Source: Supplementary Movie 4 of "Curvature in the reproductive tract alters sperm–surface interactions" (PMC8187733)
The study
The authors enclose bull sperm in water-based droplets surrounded by oil in a microfluidic chip, with droplet radii from about 30 to 140 µm, to model the soft, curved, folded lining of the fallopian tube. They track the sperm head and measure its angle to the droplet edge, its path and speed, and the tail beat.

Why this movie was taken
It is the example for an intermediate droplet size, 73 µm in radius; other movies show smaller and larger droplets. Thawed, washed bull semen in buffered salt solution was diluted with the aim of one sperm per droplet. The droplets are held still in a 62 µm deep chamber, so they are flattened disks and swimming is mostly in two dimensions. Bright-field, no fluorescent marker; contrast-adjusted. Single panel: one whole droplet in the centre, parts of neighbouring droplets around it, oil between them. The printed clock runs from 0.00 to 9.80 s, about 0.07 s per frame, played in real time. Scale bar 50 µm.

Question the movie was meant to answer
How does a sperm move and orient itself relative to the curved edge of a droplet of this size over time?

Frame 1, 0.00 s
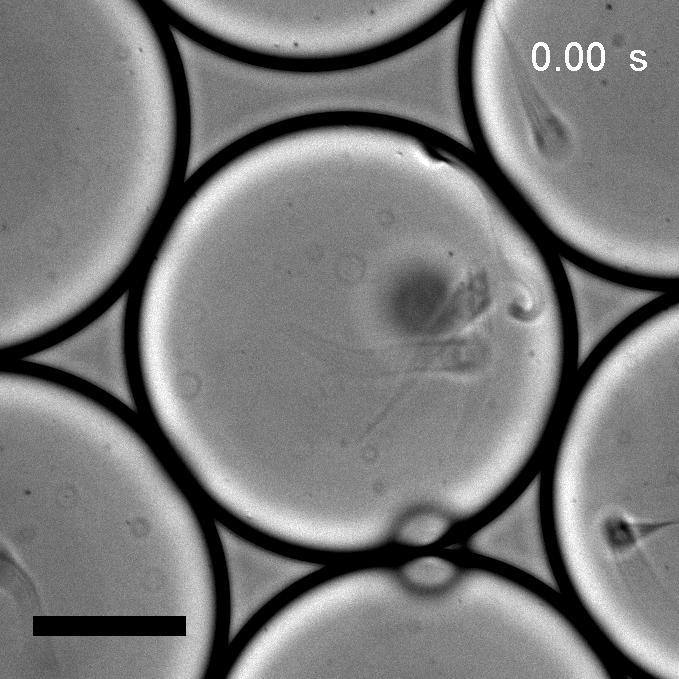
Each aqueous droplet is a small swimming arena for bull sperm, bounded by an oil interface that the cells cannot readily cross. A bull sperm has a flat, paddle-shaped head about 10 µm long, a mitochondria-packed midpiece and a tail of roughly 50 to 60 µm. Dynein motors slide the tail's microtubules, and the resulting bending waves push the head forward. Sperm in other confined settings tend to gather at walls and swim along them, probably through steric contact, hydrodynamics and the beat pushing the head toward the surface. The experiment asks whether a 73 µm radius of curvature, only slightly longer than a whole cell, lets a sperm keep following the edge, and at what head angle.

The central droplet seems to hold more than the intended single sperm. A small, high-contrast body lies against its upper right interface, probably a sperm head seen edge-on, with a thin tail line running along the edge toward a curled structure. One frame cannot settle whether the curl is the end of that tail or a separate, coiled cell. At least two fainter, out-of-focus head-like shapes lie farther inside, beside a dark blob of uncertain identity. Their doubled tail outlines, clearest in the upper right neighbour, could be defocus as easily as beating. The lower right edge, enlarged here, has no clear sperm against it yet.

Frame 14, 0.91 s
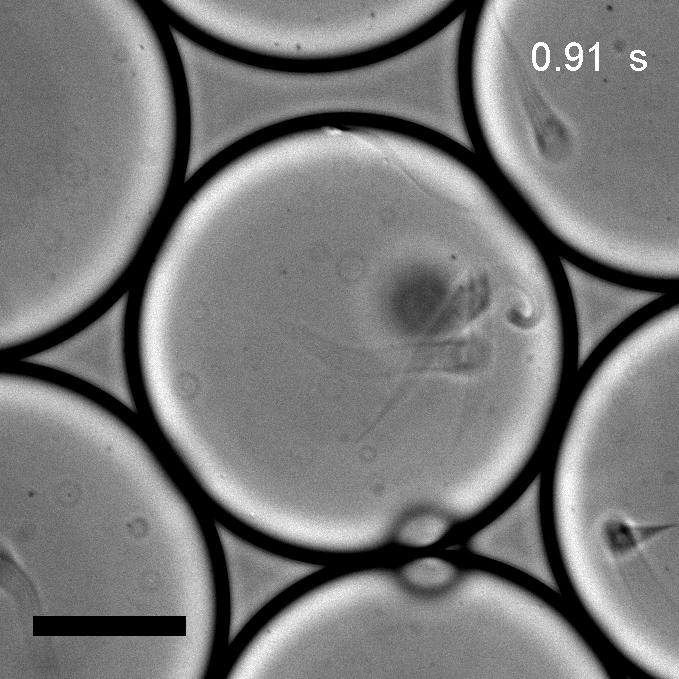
One motile sperm is following the curved interface of the central droplet, head first, from its upper right toward its top. The head advances roughly 33 µm in 0.91 s, about 36 µm/s on average, while the tail trails along a chord inside the droplet. The contact is not rigid. Mostly the head tilts outward into the edge, at about 25-40°, but at 0.49 s it is bright and broad, turned about 20° inward and roughly 5 µm inside the edge, and by the next frame it is back at the wall. The tail alternates just as quickly between nearly straight and strongly bent: at 0.21 s and again at 0.77-0.84 s, the segment behind the head turns steeply inward. This fits a dynein-driven beat swinging the head about its contact with the wall, but bull sperm commonly beat at over 20 Hz [PMC6199306], too fast for about 14 frames per second to follow a single wave. Thrust directed partly into the interface probably keeps returning the head there.

The curled structure stays behind as the swimmer leaves, so it is a separate cell, perhaps a coiled, immotile sperm; it drifts about 2 µm. The inner cells, and the one in the upper right neighbour, hardly move, so their doubled outlines are more likely defocus than beating.

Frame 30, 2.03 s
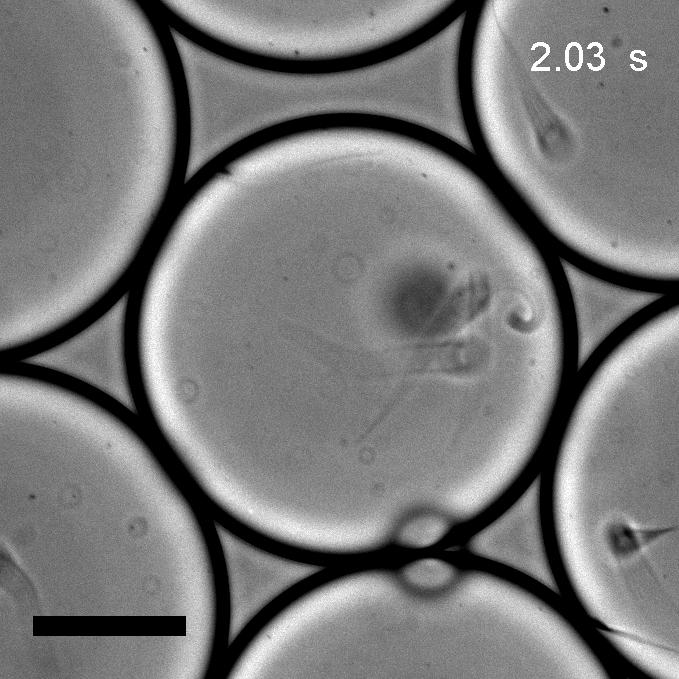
The sperm keeps tracking the interface head first, from the top of the droplet toward its upper left. It covers about 40 µm of arc in 1.12 s, again averaging about 36 µm/s, so the curved edge has neither stalled nor released it. The head switches between thin and dark and broad and bright from one frame to the next. It looks broad, nearly parallel to the wall and about 4-6 µm inside it at 0.98, 1.47 and 1.96 s, and is back at the wall, tilted outward by about 30-35°, at 1.40, 1.61 and 1.82 s. The broad view recurs about every 0.5 s. Rolling of the flat head about its long axis, together with the tail's beat, probably produces it, although a change in height against the bulging droplet wall could contribute and the frame rate may make the rhythm look slower than it is. In bovine sperm at other walls, rolling switches the cell between pressing into the wall and turning away from it, which prolongs its stay there [PMC8387022].

A second motile sperm has come into view along the edge of the lower right neighbour, circling clockwise, opposite to the central cell's sense. Edge-following is therefore not restricted to one direction. The inner cells remain stationary, while the coiled one drifts by about 2 µm, as a loose, non-swimming cell would.

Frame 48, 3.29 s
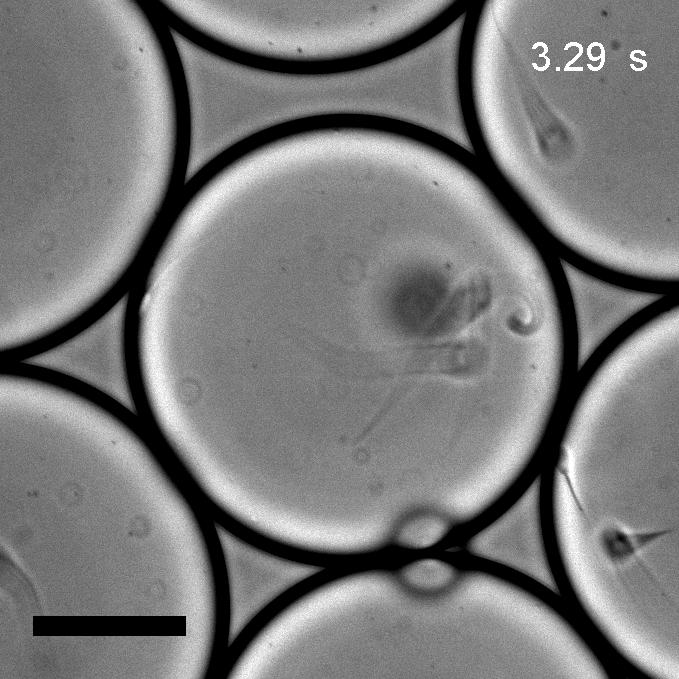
The central sperm keeps pushing into the interface as it swims, sliding counterclockwise from the upper left of the droplet toward its left side. The head axis is tilted outward from the local edge by very roughly 20-40° where it can be read, at 2.24, 2.66 and 3.08 s. Part of the thrust then points into the wall, supporting the earlier guess that propulsion holds the cell there. Between these moments, at 2.31, 2.80 and 3.22 s, the head is broad and bright, parallel to the edge or turned up to about 10° inward, and about 5 µm inside it, then returns to the wall by the next frame. Edge-following is thus an alternation of pushing in and briefly turning away, about every 0.4-0.5 s as sampled, probably driven by rolling and the beat together.

The head covers about 51 µm of arc in 1.26 s, about 40 µm/s, slightly faster than before. It also crosses the stretch flattened against the upper left neighbour, so this local loss of curvature does not release it.

In the lower right neighbour, the clockwise swimmer moves at least as fast, roughly 45 µm/s, passing a nearly stationary sperm without leaving the edge. Motility, probably preserved unequally through freezing and thawing, seems to separate edge-followers from the idle inner cells.

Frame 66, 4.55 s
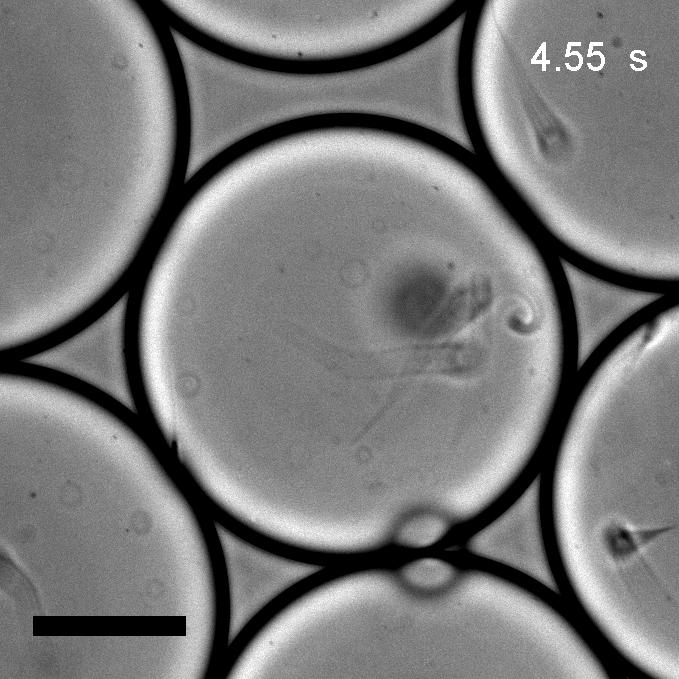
The central sperm keeps following the wall counterclockwise, carried from the left side toward the lower left, where the next droplet presses against its interface. Its head covers about 50 µm of arc in 1.26 s, near 40 µm/s, so a 73 µm radius still holds it. By 4.55 s the dark, narrow head axis tilts outward by roughly 25-30° from the local edge, close to its earlier angle. The broad, bright views at 3.64, 4.13 and 4.48 s still turn parallel to the edge or slightly inward, but the head stays within about 4 µm of it, closer than in most earlier turns. The swing of the head about the wall therefore continues with a smaller inward reach, perhaps because the beat or the cell's height against the wall has changed.

The clockwise swimmer in the lower right neighbour advances at a steady 45 µm/s or so, while its head and tail switch between shallow and steep from frame to frame: the tail lies nearly along the wall at 3.57 s and arches into the droplet at 3.71 s. Its head tip briefly stops advancing when the head pivots steeply, then jumps ahead as it flattens. Steep and shallow postures are thus parts of one repeating stroke, and net progress along the edge hardly changes. The inner cells remain idle.

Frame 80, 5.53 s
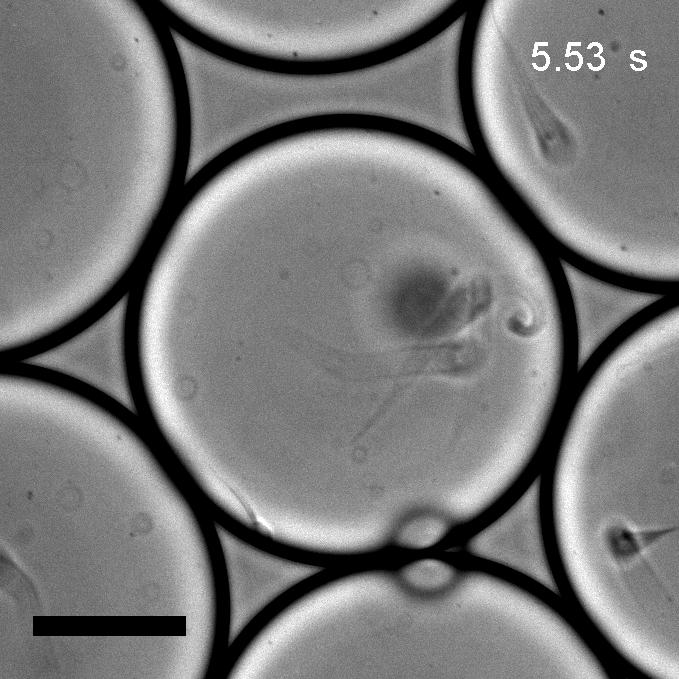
The central sperm leaves the stretch pressed against the lower left neighbour and follows the free, curved edge onward toward the bottom of the droplet, so regaining full curvature does not release it either. Its head covers about 41 µm of arc in 0.98 s, near the earlier 40 µm/s. The tilt into the wall varies within each stroke: the head axis points outward from the local edge by roughly 20-30° at 4.76 and 5.18 s, is steep at 5.11 and 5.46 s, and turns about 10° inward at 4.83 and 5.32 s, while staying within about 4 µm of the edge. Net speed does not change measurably with these swings, so they are probably parts of one beat-and-roll cycle rather than separate fast and slow gaits.

The head is dark at 4.69 s, bright at 5.04 s, dark at 5.18 s and bright again by 5.39 s, fitting repeated rolling while the tail bends and straightens inside the droplet. The clockwise swimmer next door has left the field, and the inner cells stay idle. A lens-shaped body on the interface lies about 45 µm ahead.

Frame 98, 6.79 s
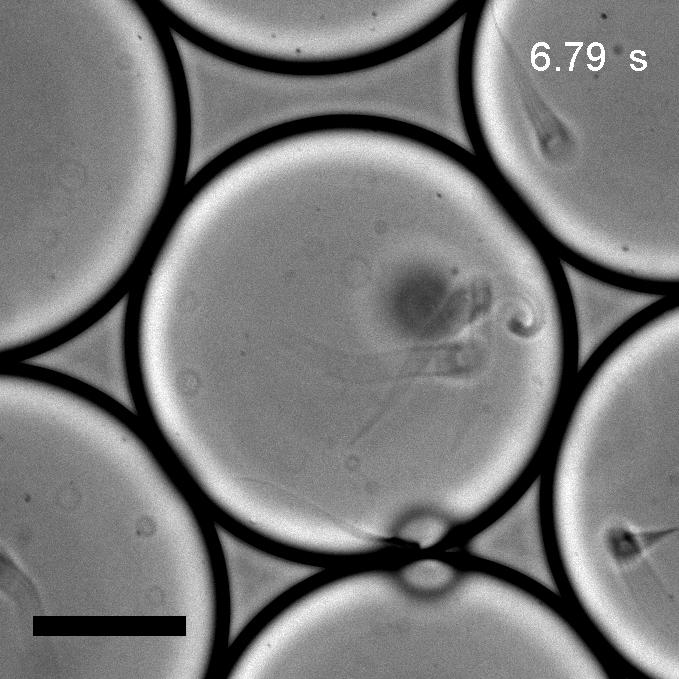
The central sperm keeps following the interface counterclockwise along the bottom of the droplet, and its head now overlaps the lens-shaped body where the lower neighbour meets this droplet. It covers about 50 µm of arc in 1.26 s, still near 40 µm/s on average. From frame to frame the head swings widely: it turns nearly parallel to the wall and up to about 5 µm inside it at 5.67 and 6.02 s, tilts outward by about 25-30° at 6.16 s, hooks toward the interface at 6.37 s, and stands steeply against it at 6.58 and 6.72 s before flattening to about 30° by 6.79 s. Its tip seems to pause while the head is steep and then jump forward, which the pivoting of a 10 µm head would itself produce; the advance over whole strokes stays steady, so the pauses do not show weaker propulsion. The dark edge partly hides the tip.

The flagellum is strongly bent behind the head at 6.72 s and a gentle wave across much of its length at 6.79 s, its far end trailing well inside the droplet. The lens-shaped body has not visibly moved or deflected the sperm; whether the cell gets past it remains open. The inner cells stay idle.

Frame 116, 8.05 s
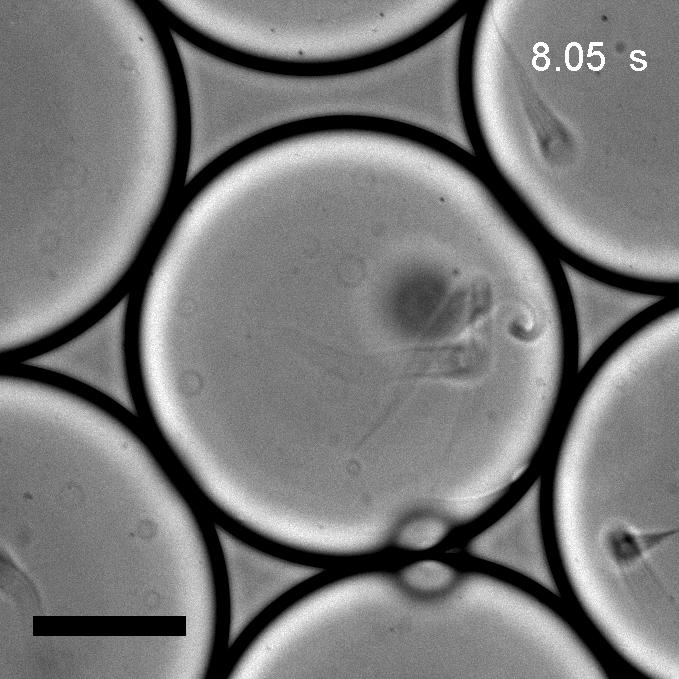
The central sperm gets past the lens-shaped body and holds the interface beyond it, settling the open question, though its head twice turns well off the wall. Alongside the lens the head is bright and inset at 6.86 s, then presses outward again; by 7.21 s it tilts roughly 40° into the edge. At 7.42 s the head, bright and broad, points about 25° into the droplet and lies about 7 µm from the wall, and at 7.98 s it does nearly the same, about 20° inward and 5 µm off. In each case it is back at the edge by the next frame. The second turn comes beyond the lens, and similar turns came before it, so the body is not needed to explain them; it may have enlarged the first. The same alternation of roll and tail bend that turned the head inward earlier is the likelier cause.

The whole passage covers about 42 µm of arc, roughly 33-35 µm/s, modestly slower than before. Edge-following therefore tolerates short separations: the wall does not clamp the cell, and the next part of the stroke steers it back. The tail trails back along a shallow chord by 8.05 s, and the inner cells remain idle.

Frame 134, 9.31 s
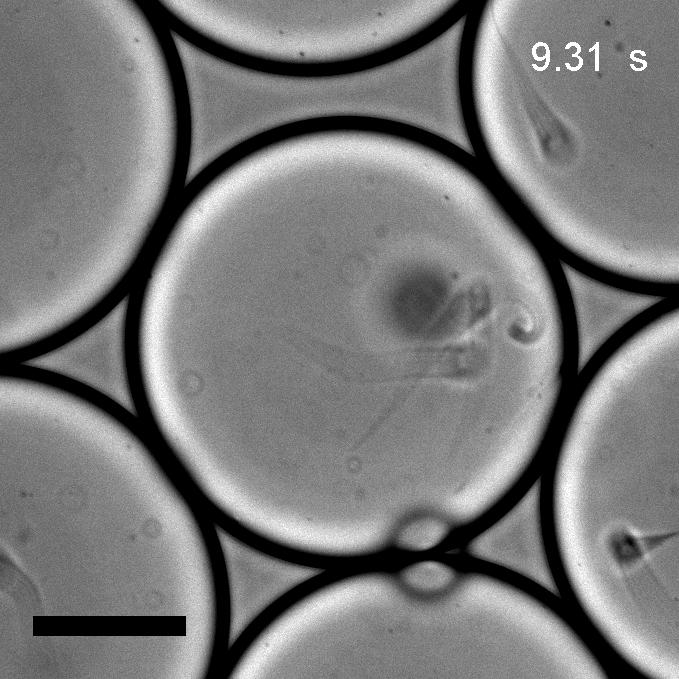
The central sperm keeps following the interface counterclockwise, now along the stretch pressed against the lower right neighbour, bringing it to roughly three quarters of a lap. At 8.47 s the dark, narrow head tilts outward from the edge by about 30° with the tail trailing along a shallow chord. By 8.68 s the head is bright and broad, pointing inward by roughly 25° and about 6 µm off the wall; in the next frame it is back at the edge. At 9.17 s it is again broad and about 5 µm inside, this time parallel to the wall, and at 9.24 s it is back in contact and angled steeply outward.

No lens-shaped body lies here, so obstacle deflection is not needed to turn the head. The deepest turns coincide with a bright, broad head, as in the first half of the lap, so a recurring combination of roll and tail bend probably turns the head inward and the next phase returns it.

The head covers about 36-40 µm of arc, near 30 µm/s, somewhat slower than the 40 µm/s of mid-movie, although the dark edge nearly hides it by 9.31 s. The inner cells remain idle.

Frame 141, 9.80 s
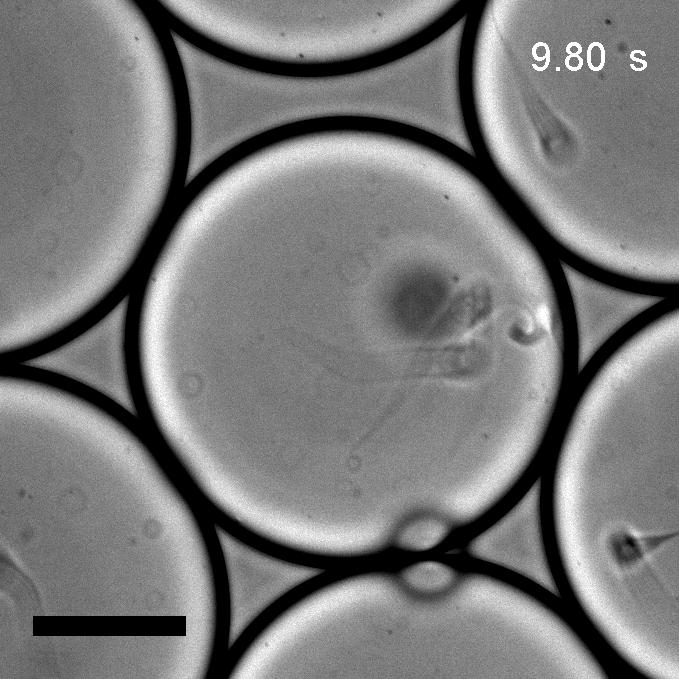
The central sperm leaves the stretch pressed against the lower right neighbour and follows the free edge up the right side of the droplet, passing between the wall and the coiled sperm. Its head advances about 19 µm in 0.49 s, near 40 µm/s, though so short an interval gives only a rough speed. At 9.66 s the dark, narrow head tilts outward from the edge by about 25-30°, with the tail curving back close to the wall.

By 9.80 s the head is bright and broad, about 5 µm off the wall and nearly parallel to it or turned slightly inward. The same posture has recurred since the first second of the movie, so it most likely belongs to the cell's repeating roll and beat; interaction with the nearby coiled cell is possible but not needed. Return to the wall is not seen because the movie ends here.

After roughly four fifths of a lap, a 73 µm radius has held this sperm in an edge-following mode that alternates between outward tilt into the wall and brief turns away from it, without sustained escape. The inner cells remain idle, while the coiled cell has drifted about 8 µm in all, clockwise, against the swimmer's direction.

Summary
A bull sperm stays at a curved oil-water interface because its beating tail drives the head forward and, when the head tilts outward, partly into a wall it cannot cross. The wall probably turns that push into travel along the edge; hydrodynamic attraction may contribute but was not measured. From 0.00 to 9.80 s the central sperm swam counterclockwise, head first, for about 360 µm, roughly four fifths of a lap, averaging about 37 µm/s. It followed both free edge and stretches flattened against neighbours. From the first second its head alternated between dark, narrow and tilted into the wall, and bright, broad and turned parallel or inward, a few micrometres inside the edge, probably through rolling and the beat together. The clear inward views lasted a single frame, and the head was back by the next. They reached about 5-6 µm in early, stayed mostly closer to the wall in mid-movie, and reached 5-7 µm after 7.4 s. Speed was near 40 µm/s in mid-movie and nearer 30-35 µm/s from about 7 to 9.3 s. The inner sperm stayed idle throughout.

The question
In this 73 µm droplet, the sperm follows the edge persistently in one direction without keeping a fixed orientation. Its head usually tilts outward by about 20-45°, and repeatedly swings parallel or up to about 25° inward, lifting off briefly without escaping. The frames at 2.03, 5.53 and 8.05 s show the head at the edge in successive positions; 0.49, 0.98, 2.31, 3.22, 7.42 and 8.68 s show the turns away. The movie answers the question clearly for path and direction, but only partly for angle, because the dark edge often hides the head tip and about 14 frames per second is too slow for the beat. One cell, less than one lap and no other radius here cannot show how curvature sets the behaviour.

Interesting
First, up to 5.6 s the bright, inward-turned head recurs about every 0.5 s, before any obstacle is reached. Rolling is a likely cause: in bovine sperm at other walls it switches the cell between pressing into the wall and turning away, lengthening its stay [PMC8387022]. Bull sperm can beat at over 20 Hz [PMC6199306], so the half-second rhythm may be a sampling effect. Confidence is high for the recurrence and low for its true rate and cause; high-speed imaging of head roll would test this.

Second, steep head angles do not clearly slow the cell. The head tip pauses when it pivots steeply and jumps ahead as it flattens, but progress averaged over whole strokes stays steady, in the central sperm around 6.6 s and in the lower right neighbour at 3.50-3.71 s. The pauses are probably geometric. Confidence is moderate; tracking the neck as well as the tip at high speed would separate pivoting from lost thrust.

Third, the lower right neighbour's swimmer circled clockwise, opposite to the central cell. Direction may depend on how a cell first meets the wall, rather than on a fixed handedness. Confidence is low with two cells; many cells tracked from first contact would tell.

